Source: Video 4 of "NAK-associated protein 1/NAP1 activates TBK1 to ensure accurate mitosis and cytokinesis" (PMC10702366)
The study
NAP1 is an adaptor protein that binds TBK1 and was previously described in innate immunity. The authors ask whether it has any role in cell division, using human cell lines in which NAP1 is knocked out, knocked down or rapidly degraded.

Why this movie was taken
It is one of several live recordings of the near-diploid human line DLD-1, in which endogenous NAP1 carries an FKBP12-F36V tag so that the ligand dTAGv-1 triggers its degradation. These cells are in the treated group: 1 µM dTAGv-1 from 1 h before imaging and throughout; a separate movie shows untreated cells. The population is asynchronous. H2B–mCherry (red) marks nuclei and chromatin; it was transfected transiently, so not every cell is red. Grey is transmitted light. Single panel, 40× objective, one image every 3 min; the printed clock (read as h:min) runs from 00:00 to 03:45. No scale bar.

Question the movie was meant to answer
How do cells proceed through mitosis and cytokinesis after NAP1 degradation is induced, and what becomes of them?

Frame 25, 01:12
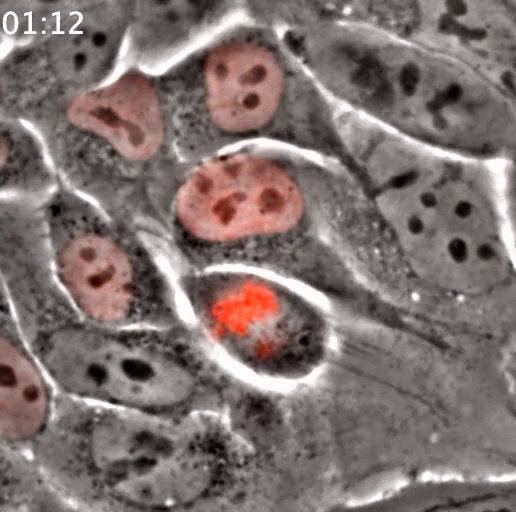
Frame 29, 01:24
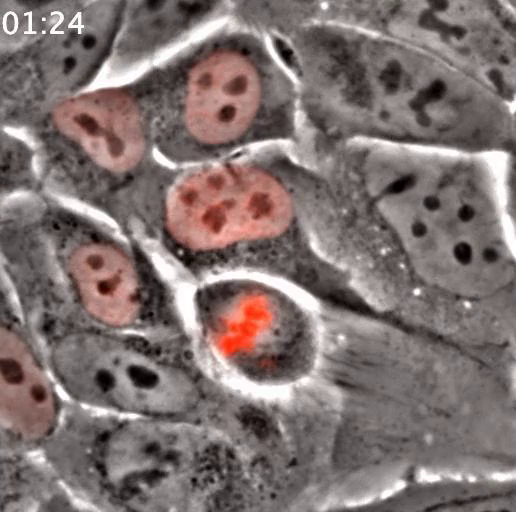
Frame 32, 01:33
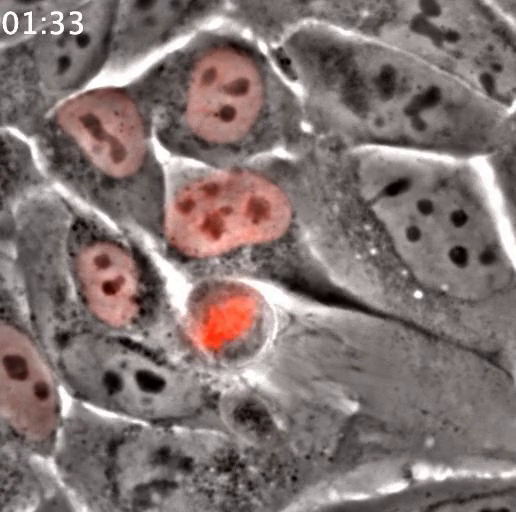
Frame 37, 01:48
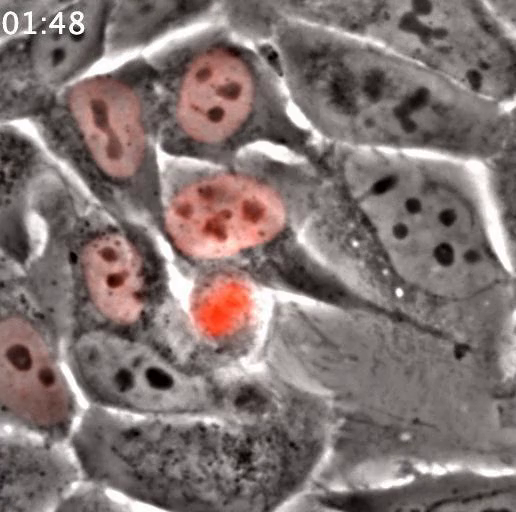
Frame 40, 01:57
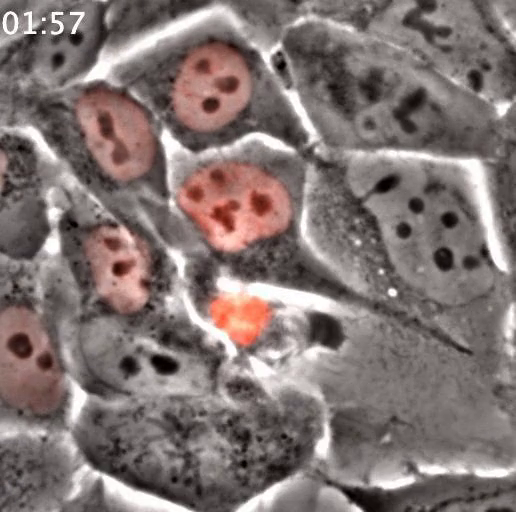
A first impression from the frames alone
Both treated divisions built an off-centre metaphase plate that was not recentred, and both looked unequal afterwards. Seen: at 01:09-01:24 the labelled plate hugs one cortex, and an obvious pale half-spindle lies only on the other side. The smaller chromatin body later lies on the crowded side. In the unlabelled cell the plate sits clearly toward one end from about 01:57 to 02:27, and the daughters look unequal in size at 02:33. Known: cortical dynein and astral microtubules normally centre the spindle, and the furrow follows the spindle. Inference: the two divisions may share a spindle-positioning or astral microtubule fault that is milder in the cell that succeeds. The notes treat the two divisions as failure versus success, but this feature links them. Two cells and a 2D view cannot exclude chance, cell shape or tilt.

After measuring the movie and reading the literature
Two off-centre division plates, one recentred
Two cells dividing after loss of the protein NAP1 lined up their chromosomes off-centre, but one of the two was centred again before its chromosomes separated, so these two cells do not show a shared fault in placing the division machinery.

Tests that could not be run come first: there is no untreated distribution (one untreated cell with an edge-on plate in V1, one still cell in Fig. 3R), no spindle-pole, astral or cortex marker, and no 3D. Cause is therefore untested.

The reader saw two treated cells with off-centre plates that were not recentred and proposed one shared positioning fault. Off-centre plates are present in 2 of 2 cells; lack of recentring before anaphase holds in 1 of 2.

In the labelled cell the offset index is 0.26 and 0.22 at 01:09-01:12 (0 = centred), then fluctuates between 0.04 and 0.18, with a poorly measured 0.22 at 01:30. After the cell has rounded it is 0.01-0.10 in 4 of 4 measured frames, with some scattered edge hits. This cell later missegregates: chromatin lies off the plate, and a strand joins a large body and a small one holding about 15-20% of the display-scaled red signal. The small body does lie on the formerly crowded side, as the reader said.

The unlabelled cell has a strong offset, rising from 0.17 to 0.39 over about 27 min. From 02:09 to 02:27 the plate stays within 1 px in the image while the near edge advances 25 px and the far edge 4 px. Relative to drifting neighbours the plate shifts a few px toward the near edge, which goes against a purely passive plate. At anaphase onset the index falls to about 0.21 as the far edge pulls in. The daughters look unequal at 02:33 (4971 and 8974 px), but that outline merges with neighbours, and the short-side daughter later has a nucleus at least as large by eye.

Elsewhere, 3 of 3 treated cells in V3 stay at 0.21 or below and the V1 untreated cell at 0.17 or below. V2 reaches 0.35, but mostly face-on. The unlabelled cell exceeds all of these; that single case keeps a slow centring response possible.

Uneven rounding in a crowded layer is my preferred reading, at about 50%, and is inferred from two cells. A shared fault is less likely (12%): one cell recentred, and the cell with the larger offset was the one that divided. Support for that rival comes from the reported TBK1-NuMA-dynein link (abstract).

The source paper, whose Fig. 3R-X shows this experiment, quantifies unequal cytokinesis (24.01% versus 3.44%, Fig. 3P), but I found no plate offset in the parts read. What is left as new is small: a description of two cells.

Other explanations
1) Shared spindle-positioning or astral-microtubule fault from NAP1/TBK1 loss, about 12%. For: TBK1 loss is reported to reduce NuMA-dynein binding (PMC4682058 abstract), cortical NuMA-dynein moves spindles (PMC6037482 abstract), and the unlabelled offset exceeds every other cell measured. Against: 1 of 2 cells recentred and 3 of 3 V3 treated cells stay at 0.21 or below. Untested: poles, asters, cortex.
2) Ordinary cell-to-cell variation unrelated to treatment, about 28%. It is compatible with uneven rounding too. For: untreated V1 reaches 0.17 in 1 of 3 frames, and the untreated Fig. 3R cell looks roomier on one side by eye, not measured. Against: no untreated cell seen reaches 0.39. Two untreated cells cannot decide.
3) Tilt or projection as the main cause, about 10%. Plausible for the labelled cell, which defocuses on rounding; weak for the unlabelled one, with an edge-on plate and pale half-spindles on both sides.
Separate point: the unequal chromatin in the labelled cell is more simply missegregation. Chromatin off the plate is visible at frames 24-29 and a strand joins the bodies at frames 43-45. The small body being on the once-crowded side agrees with the reader but is one event.

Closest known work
Nearest opened: PMC10702366 (source paper, opened): same movie; reports unequal cytokinesis and unequal nuclear division after NAP1 loss. Left over: plate-to-cortex offset in two cells and its change with cell outline.
PMC4682058 (opened by keyword passages, plus abstract): TBK1 loss causes spindle defects and reduces NuMA-dynein binding; the search for position, orientation, astral or asymmetry returned only references.
Abstract only, not opened: PMC4536468 (plates offset within the spindle recentre before anaphase; here the plate is off-centre in the cell), PMC4910015 (edge retraction during rounding correlates with spindle axis; orientation, not centring), PMC4696517 (rounding against confinement and spindle orientation), PMC4110440 (review: off-centre spindles give unequal daughters).
Lead from memory only: Kiyomitsu and Cheeseman on anaphase correction of off-centre spindles; not retrieved in checks.

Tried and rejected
Automatic plate pick at frame 51 (offset 0.01) rejected: it landed on one chromatid set. Frame 31 (0.22) is reported but treated as a poor edge pick. The projected area ratio of 0.55 was not taken as a volume ratio. V2 was not used as a repeat (face-on plate), V5 not scorable. Frame differences showed no repeated frames. Drift was measured on three neighbouring regions, with a synthetic 10 px shift recovered; the first draft's claim of a stationary plate is narrowed to frames 44-50 in image coordinates.

